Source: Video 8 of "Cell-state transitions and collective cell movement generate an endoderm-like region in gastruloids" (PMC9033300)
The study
The authors grow 3D aggregates of mouse embryonic stem cells (gastruloids) in Activin and FGF, normally with a pulse of the Wnt agonist Chiron from 48 to 72 h after plating, and follow cell states and cell movements by live imaging and immunostaining.

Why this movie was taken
To follow E-cadherin and cell movements in one live aggregate at cellular resolution. Cells carry E-cadherin-GFP (E-cad-GFP/Oct4-mCherry line). The Chiron pulse is presumed, not stated for this movie. Two-photon imaging near the midplane. Left: sulforhodamine B (SRB), a dye in the medium that marks extracellular space and so outlines cells; medium is yellow, cell interiors purple. Right: E-cadherin-GFP, blue (low) to green-yellow (high). In SRB, very bright bodies are dead cells and small fast bright spots are probably vesicles. Timelapses were registered to remove rapid rotation and drift; the tilted black borders probably come from this. Printed clock runs from 76 to 90 h; frames 2 to 4 min apart. Scale bar 100 µm.

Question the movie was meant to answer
How do E-cadherin distribution, cell positions and aggregate shape change, if at all, over this period?

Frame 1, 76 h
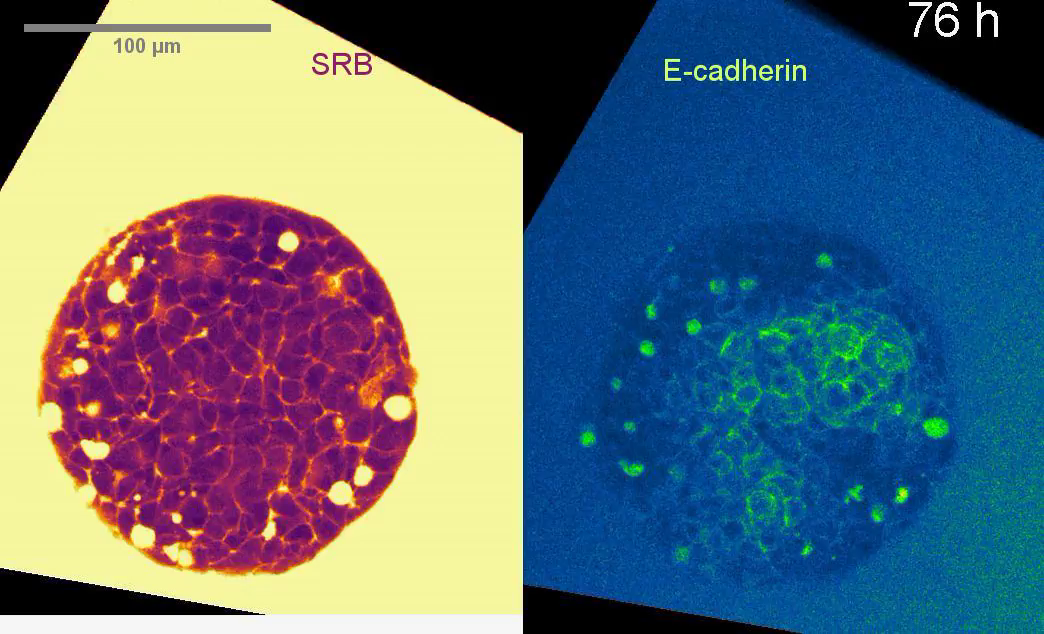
This gastruloid is a ball of several hundred or more mouse embryonic stem cells, about 150 µm across, with no extraembryonic tissue to pattern it. Its cells hold together partly through E-cadherin, which binds its counterpart on neighbouring cells and links through catenins to cortical actin. In the embryo and in other gastruloids, Wnt with Activin/Nodal and FGF drives pluripotent cells toward primitive-streak-like fates, and many of these cells lower E-cadherin and become more motile. The movie asks whether cells with different E-cadherin levels stay mixed, sort or relocate, and whether aggregate shape follows.

At 76 h, about 4 h after the presumed Chiron pulse ended, the aggregate is still nearly round but already heterogeneous inside. E-cadherin outlines cells in a large off-centre interior patch and a smaller one nearer the opposite margin, with weaker outlines between them, while most peripheral cells have little. The low cells have probably downregulated it in response to Wnt, though fate is not marked here. SRB shows them still packed, with narrow gaps that widen at some junctions and near the rim, so low E-cadherin has not meant dispersal. The round bodies bright in both channels, mostly peripheral, are dead cells, so their GFP-channel signal should not be read as junctional E-cadherin.

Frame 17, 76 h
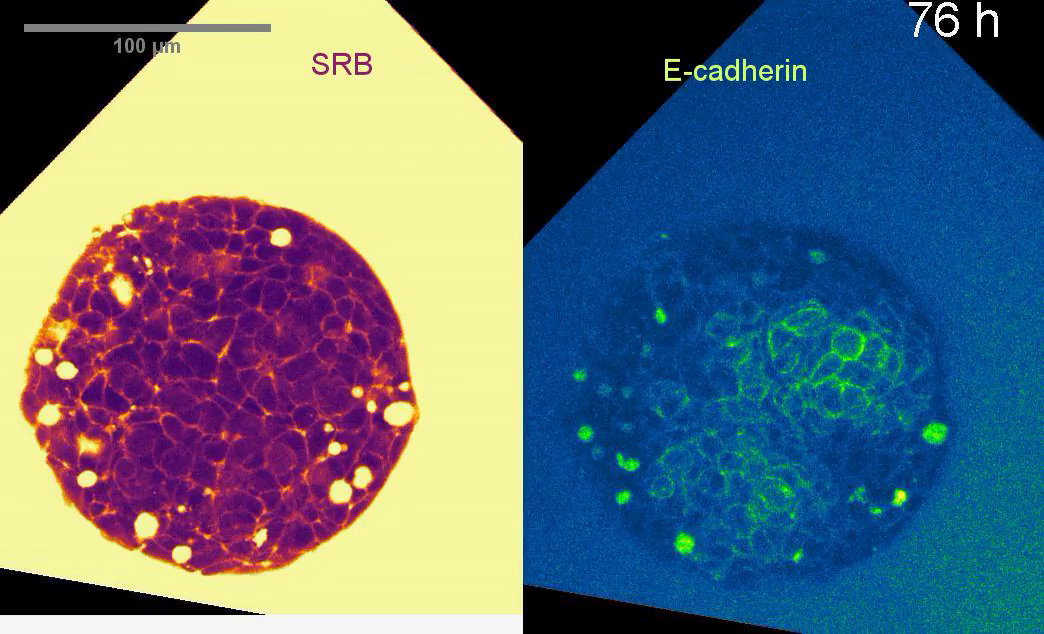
Within less than about an hour, the E-cadherin-positive cells stay grouped while their neighbourhoods rearrange. The larger patch keeps its place on one side. The smaller one spreads into a broader field of outlined cells toward the opposite margin, and a weakly labelled zone still lies between them. Cells are probably slipping past one another as junctions are remade. However, several dead bodies also leave or enter the section, so cells moving through the plane, or slight tilting, could explain part of this. New E-cadherin synthesis is not needed.

One cell in the larger patch is now large and round with a continuous E-cadherin rim, perhaps rounding for mitosis, though no division is visible.

The low-E-cadherin tissue stays packed, but the margin beside the dead cells bulges slightly and grows uneven as round cells and debris gather there. This suggests local loosening or cell shedding rather than elongation of the aggregate.

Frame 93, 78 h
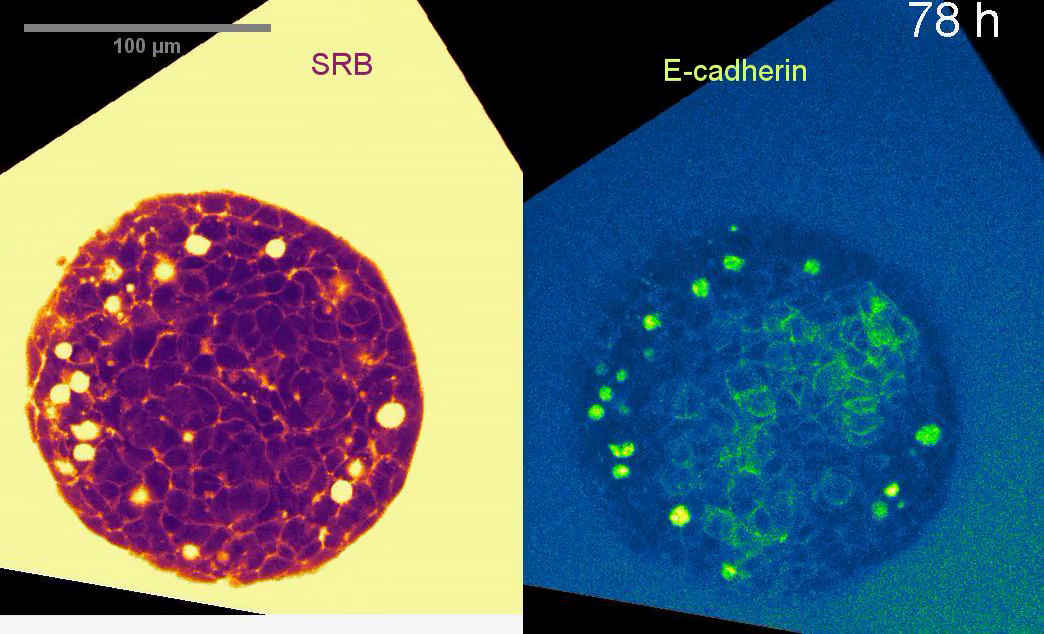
The E-cadherin-positive cells keep changing neighbours while staying together, and by 78 h their two groups are joined by labelled cells through the interior. The larger group reaches closer to the margin on its own side, and the low-E-cadherin zone that separated it from the other group is now bridged. Cells probably slide past one another by remaking junctions, with E-cadherin adhesion favouring contact among high cells. However, cells moving through the plane could also create the bridge, so this does not yet prove sorting. The round, E-cadherin-rimmed cell is no longer recognisable and no daughter pair can be followed.

More dead cells line one side, just beneath the surface. At least one sharpens gradually from a diffuse glow, suggesting it moved into the section rather than died there. Nearby low-E-cadherin cells remain packed.

The margin bulges and smooths repeatedly but the aggregate stays nearly round, so the earlier bulge was probably transient surface remodelling rather than progressive shedding.

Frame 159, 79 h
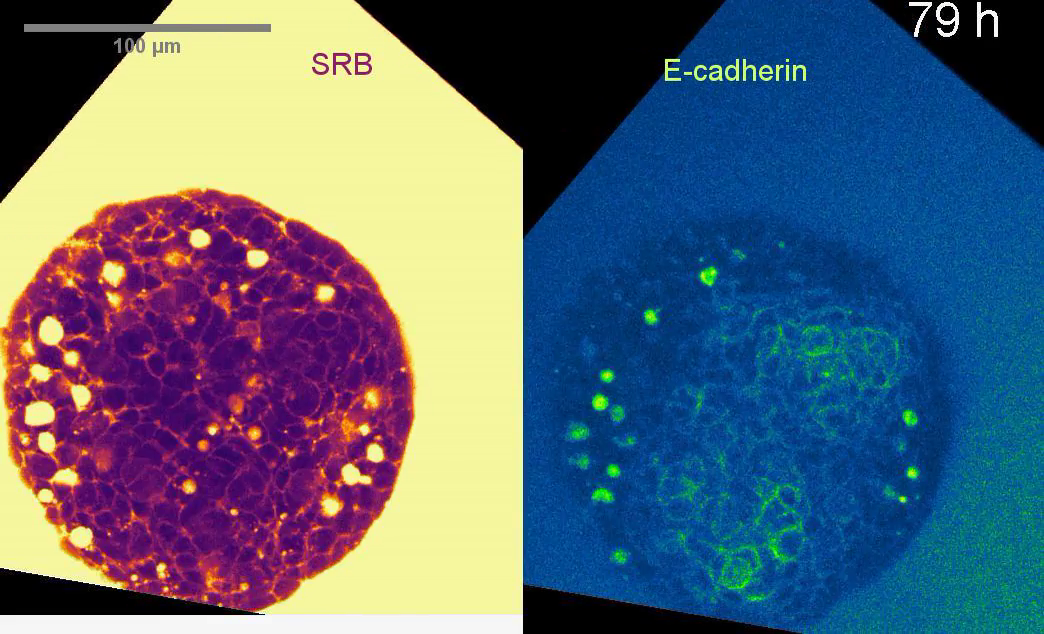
The E-cadherin-high cells separate again into two groups, so the bridge seen at 78 h was temporary, or a passing view of cells crossing the plane, and not the start of a lasting merger. Over this interval, outlines through the centre fade while one group stays compact on its original side. The other gathers near the opposite margin, where several rounded cells now share strong, continuous E-cadherin contacts. Strong cell-cell adhesion probably keeps neighbours together within each group, but their links above or below this plane are unknown.

Sorting is incomplete: one E-cadherin-rimmed cell stays on its own among low-E-cadherin neighbours for about an hour, neither joining a group nor dividing, before it fades. SRB gaps thin with depth, but at equal depth they are about as extensive around high cells as around low ones, so E-cadherin level does not visibly set packing here. The low cells form a thick layer on the side rich in dead bodies and a thin one beside the second group, so the pattern is lopsided rather than a simple core and shell. The aggregate itself remains round: internal rearrangement has not yet produced elongation.

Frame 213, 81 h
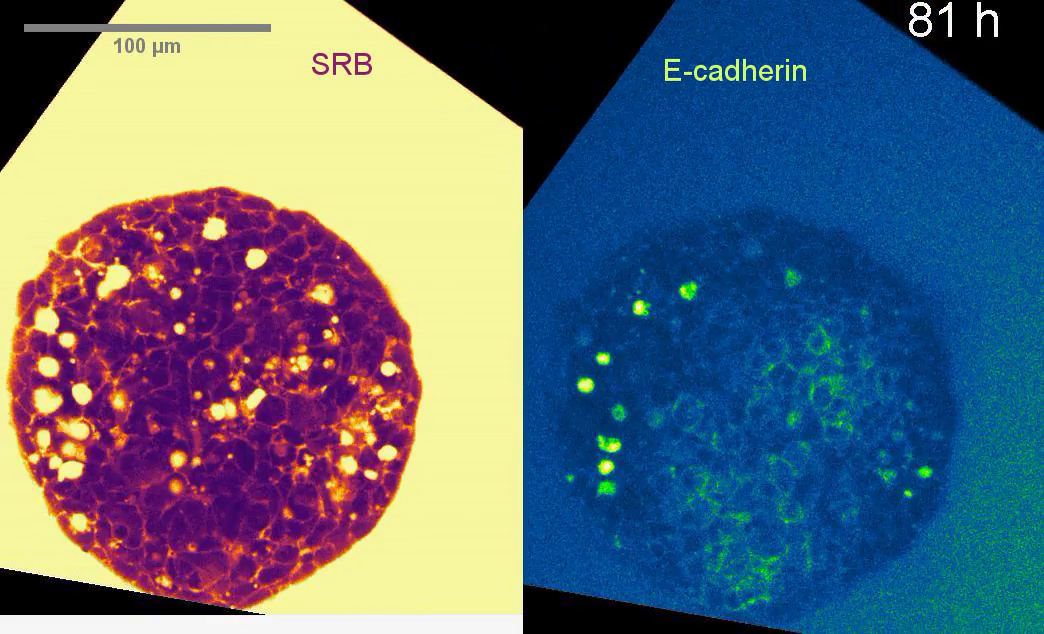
The E-cadherin-high cells remain two groups, but the gap between them partly refills with scattered labelled outlines, so their connection in this plane fluctuates rather than progressing steadily to merger or separation. The strong, continuous contacts in the group nearest the margin fade early in the interval. By 81 h its outlines are shorter and patchier, perhaps because junctions are being remade or cells have left the plane. The other group narrows and no longer reaches as near its margin, leaving a thicker low-E-cadherin layer there.

The tissue also begins to move collectively, though weakly. Relative to the aggregate as a whole, interior cells drift toward the marginal group's pole at about 2 µm/h while cells along both flanks move the other way at about 2 to 4 µm/h. Opposite motion in centre and flanks cannot come from rotation or drift of the whole aggregate, so cells are sliding past one another in streams.

From about 80 h, SRB-bright bodies accumulate deep inside, between the groups and within one of them. Most lack the strong GFP-channel signal of many peripheral dead cells. They may be newly permeable dying cells, engulfed debris or dye-filled vesicles. Surface cells bulge and smooth locally, but the aggregate stays round.

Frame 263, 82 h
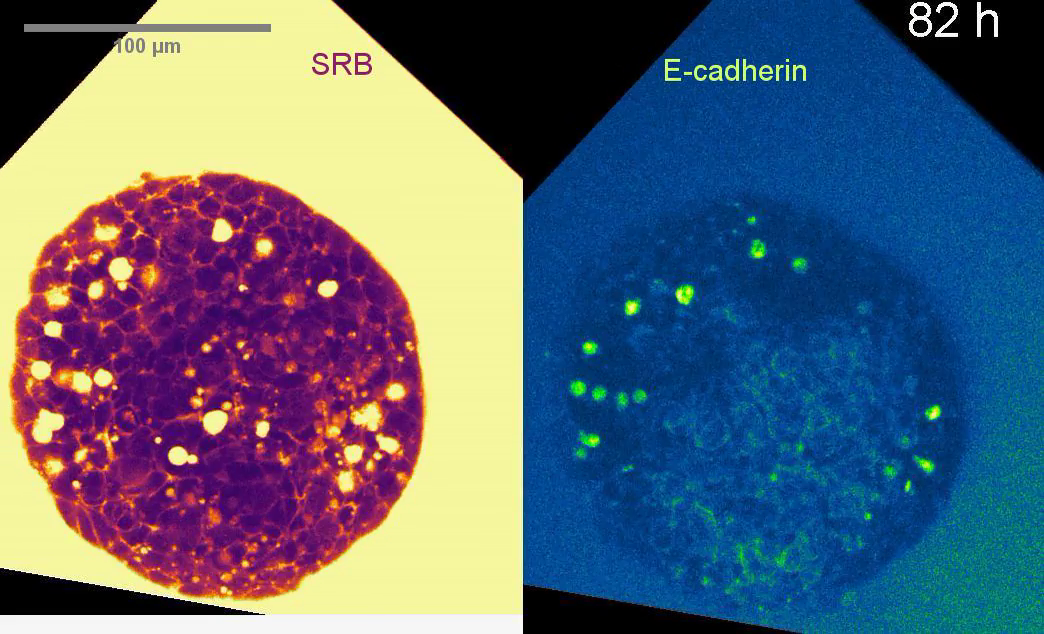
The E-cadherin-positive cells reconnect into one broad domain, with low cells forming a thick crescent around much of it. The two groups are still distinct early on, then outlined cells fill the gap around the turn of 82 h and the link persists to the end of the interval. Dead bodies in the surrounding low tissue mostly keep their relative positions, but two SRB-bright bodies deep between the groups travel about 10 to 15 µm toward the marginal group. Interior cells are therefore probably moving within the plane as the gap closes, rather than a different slice simply coming into view. Since the 78 h bridge came apart, this one may too.

E-cadherin outlines become sparser in the half away from the marginal group, and strong contacts in the inner group give way to finer, more even ones. Junction remodelling, E-cadherin loss or a deeper position could explain this, so coalescence need not mean more E-cadherin per cell. The domain still reaches toward one margin, keeping the pattern lopsided.

Many small SRB bodies near the inner group fade or disappear, perhaps cleared or carried out of plane, while larger ones remain. Low cells stay packed and the aggregate stays nearly round, so internal reorganisation still precedes any elongation.

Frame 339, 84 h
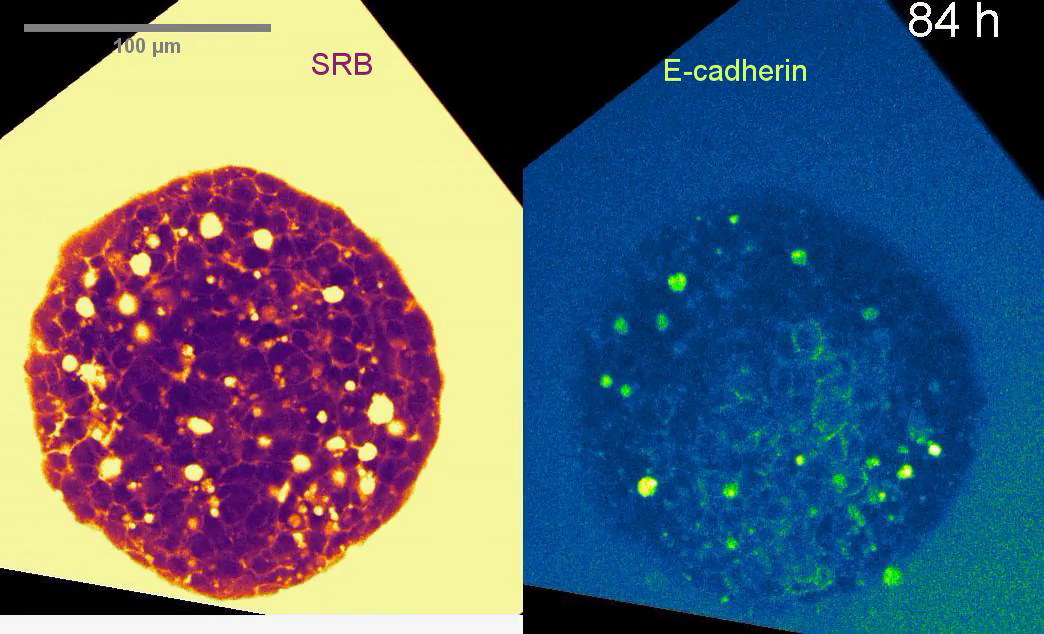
The E-cadherin-positive cells stay joined as one broad domain throughout this interval, so this link has outlasted the 78 h bridge. Coalescence is now more plausible, and several dead bodies in the low tissue beyond the domain hold their relative positions, which argues against a wholesale change of slice there. Inside the domain, contacts keep remodelling. The strong outlines near the margin weaken, and by 84 h the remaining signal is patchier, with short bright contacts deeper inside and one large, rounded outlined cell at the inner edge. That cell may be rounding for mitosis, but it appears only late and no division is seen.

New compact GFP-bright bodies appear within and beside the domain. Some match SRB-bright bodies and are probably dead cells, so they do not show rising E-cadherin. Others on the opposite flank leave the section, so some movement through the plane continues.

Surface cells bulge briefly and flatten again. The aggregate remains round, with no persistent axis of elongation.

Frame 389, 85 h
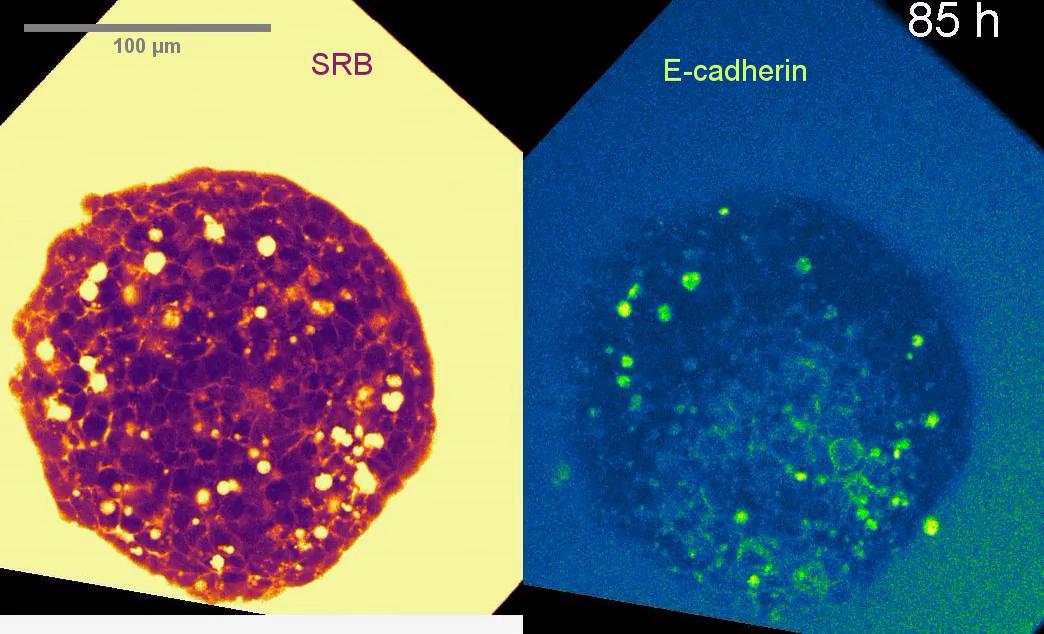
The tissue now flows in opposite directions, carrying its interior toward the pole the E-cadherin domain approaches. Relative to the aggregate as a whole, central cells move toward that pole at about 3 µm/h while cells on both flanks move away from it at about 4 to 5 µm/h. Several deep dead bodies, passive markers of this movement, travel about 10 µm the same way as the centre, so the domain's growing bias probably reflects cells moving in the plane and not only a change of depth. Outlines at the domain's inner edge fade while contacts remain or strengthen toward the margin, leaving a thicker low-E-cadherin layer on the far side. The cells stay joined at first, but by 85 h a weakly labelled zone begins to show between the inner cells and those at the margin.

The rounded cell at the inner edge persists for part of the interval, then fades without a visible division. A second large, E-cadherin-rimmed cell sits deeper in the domain beside the cluster of dead bodies from early on and remains to the end, about an hour without dividing.

Late in the interval, low-E-cadherin cells on the flank opposite that dead-cell cluster bulge outward and roughen the surface, perhaps through loosening or shedding. The aggregate as a whole remains nearly round, without clear elongation.

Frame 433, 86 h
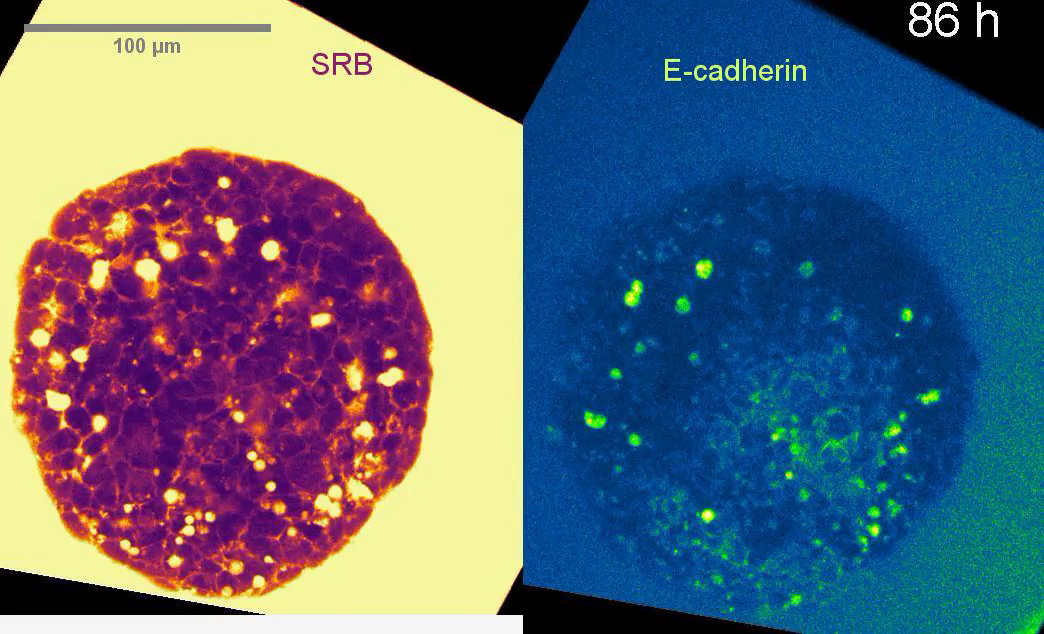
The counterflow strengthens: central cells keep moving toward the E-cadherin pole at about 3 to 4 µm/h, while low-E-cadherin cells along the flanks stream away from it, at about 8 µm/h on the flank with the dead-cell cluster and about half that on the other. Neighbours on either side of the domain must therefore be sliding past one another.

The E-cadherin-high cells keep their lopsided position but are now loosely divided. A weakly labelled zone is already present early in the interval and persists to the end, between a compact inner group and a thinner band of outlined cells along the margin, with only scattered outlines across it. Cells there probably remade contacts or shifted depth. Dead bodies in the low-E-cadherin tissue beyond the domain keep their arrangement, so wholesale tilting is unlikely, and coalescence still looks reversible in this plane.

The large E-cadherin-rimmed cell in the inner group remains in much the same place for at least the early part, and a similar one is there at the end, though it cannot be followed continuously. If it is one cell, such prolonged rounding makes ordinary mitosis less likely.

The roughened low-E-cadherin flank becomes smoother, leaving a notch, while another surface bulge rises and flattens, which favours transient surface remodelling. The aggregate remains round.

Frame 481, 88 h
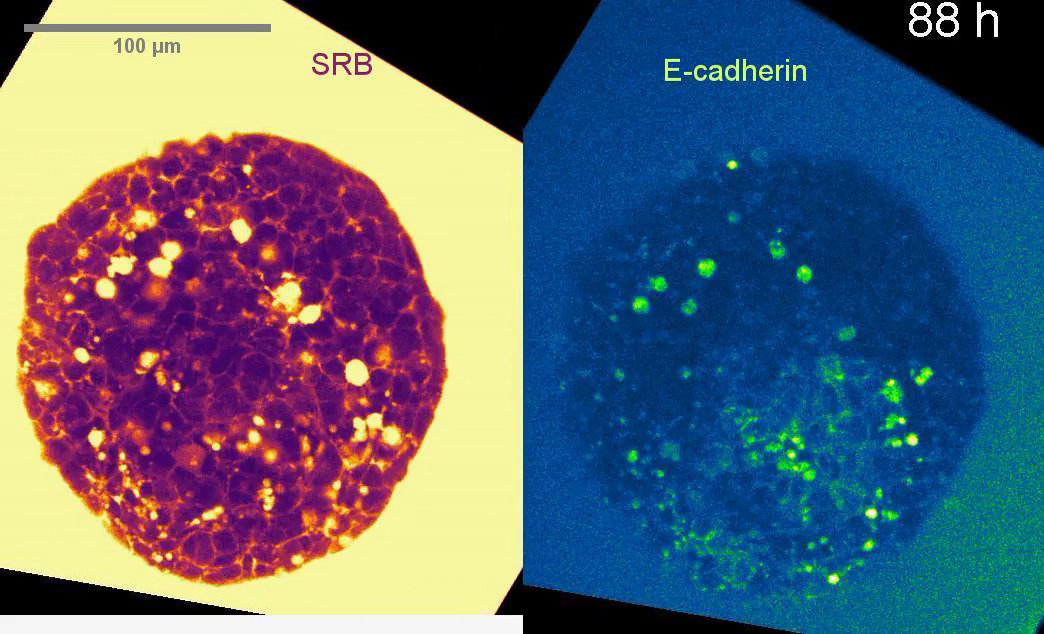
The tissue keeps circulating: interior cells move toward the E-cadherin pole at about 4 µm/h and flank cells move back toward the opposite pole at about 5 to 7 µm/h. Dead bodies near that opposite pole now move several micrometres inward while largely keeping their arrangement, so they are probably being carried with the low-E-cadherin tissue as it turns in. 

The E-cadherin-positive cells remain split into an inner group and a marginal one. The inner group keeps its off-centre place, with fine outlines on one side. Its outlines shift throughout, and the large rimmed cell is no longer recognisable. The marginal band contracts to a patch of outlined cells, probably as neighbours rearrange or leave the plane. Many of the brightest compact signals inside the inner group match SRB-bright bodies, so they are more likely dying cells or debris than newly strengthened junctions.

In the low-E-cadherin tissue beyond the inner group, dye-filled gaps develop into a cluster of fragments around a large SRB-bright body with little GFP. This suggests a low-E-cadherin cell dying and breaking up, though entry from another depth is possible.

The old surface notch shallows while low cells nearby roughen another stretch of margin, fitting transient remodelling. The aggregate remains nearly round.

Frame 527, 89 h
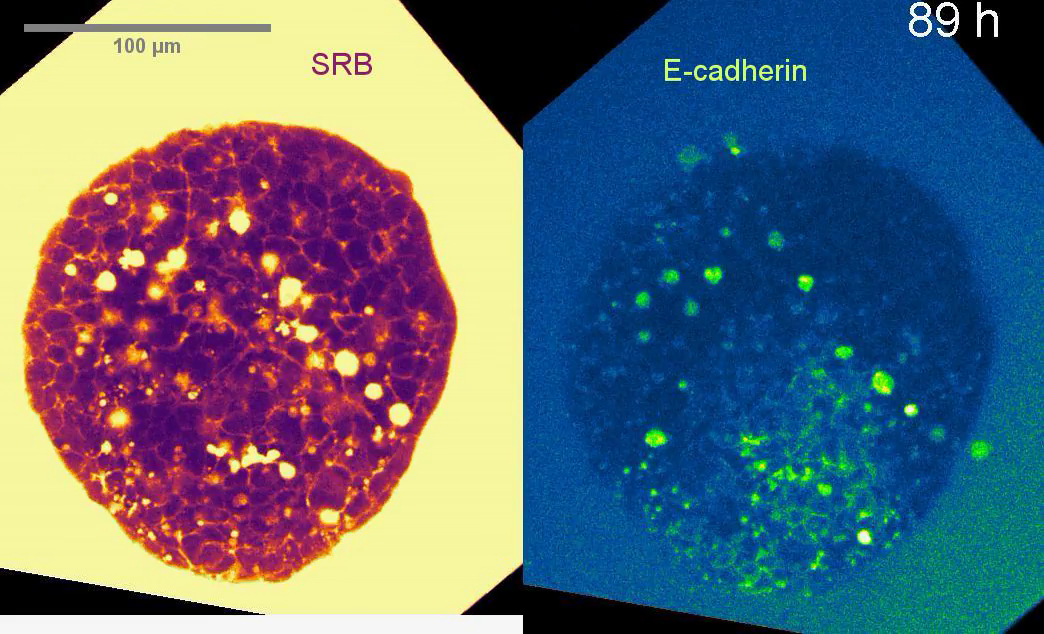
The counterflow is at its clearest so far, with interior cells moving toward the E-cadherin pole at about 5 µm/h and flank cells moving away from it at about 6 to 8 µm/h. Dead bodies follow it: those near the low-E-cadherin pole and in the interior move up to about 12 µm toward the E-cadherin pole, while some beside the flank move the other way.

The E-cadherin-positive cells rejoin as this happens. Outlined cells fill the weakly labelled gap, mainly on one side of the domain, and by 89 h one patchy domain runs from the interior to the nearby margin, while the far side remains low. The flow probably pushes the inner group toward the marginal one, though entry from nearby depths could contribute. The split was therefore reversible too, but the pole-biased position persists. A row of SRB-bright bodies gathers inside the domain, so some compact GFP signal there is probably debris.

Beside the fragmenting dead cell, a dye-filled crescent briefly opens around a dye-excluding cell, then closes, leaving small fragments. Neighbours probably resealed the space; engulfment is possible but unproven.

Late on, a GFP-bright body appears just outside the surface, perhaps a shed dead cell, though its exit is not seen. Small surface bulges form, but the aggregate remains nearly round.

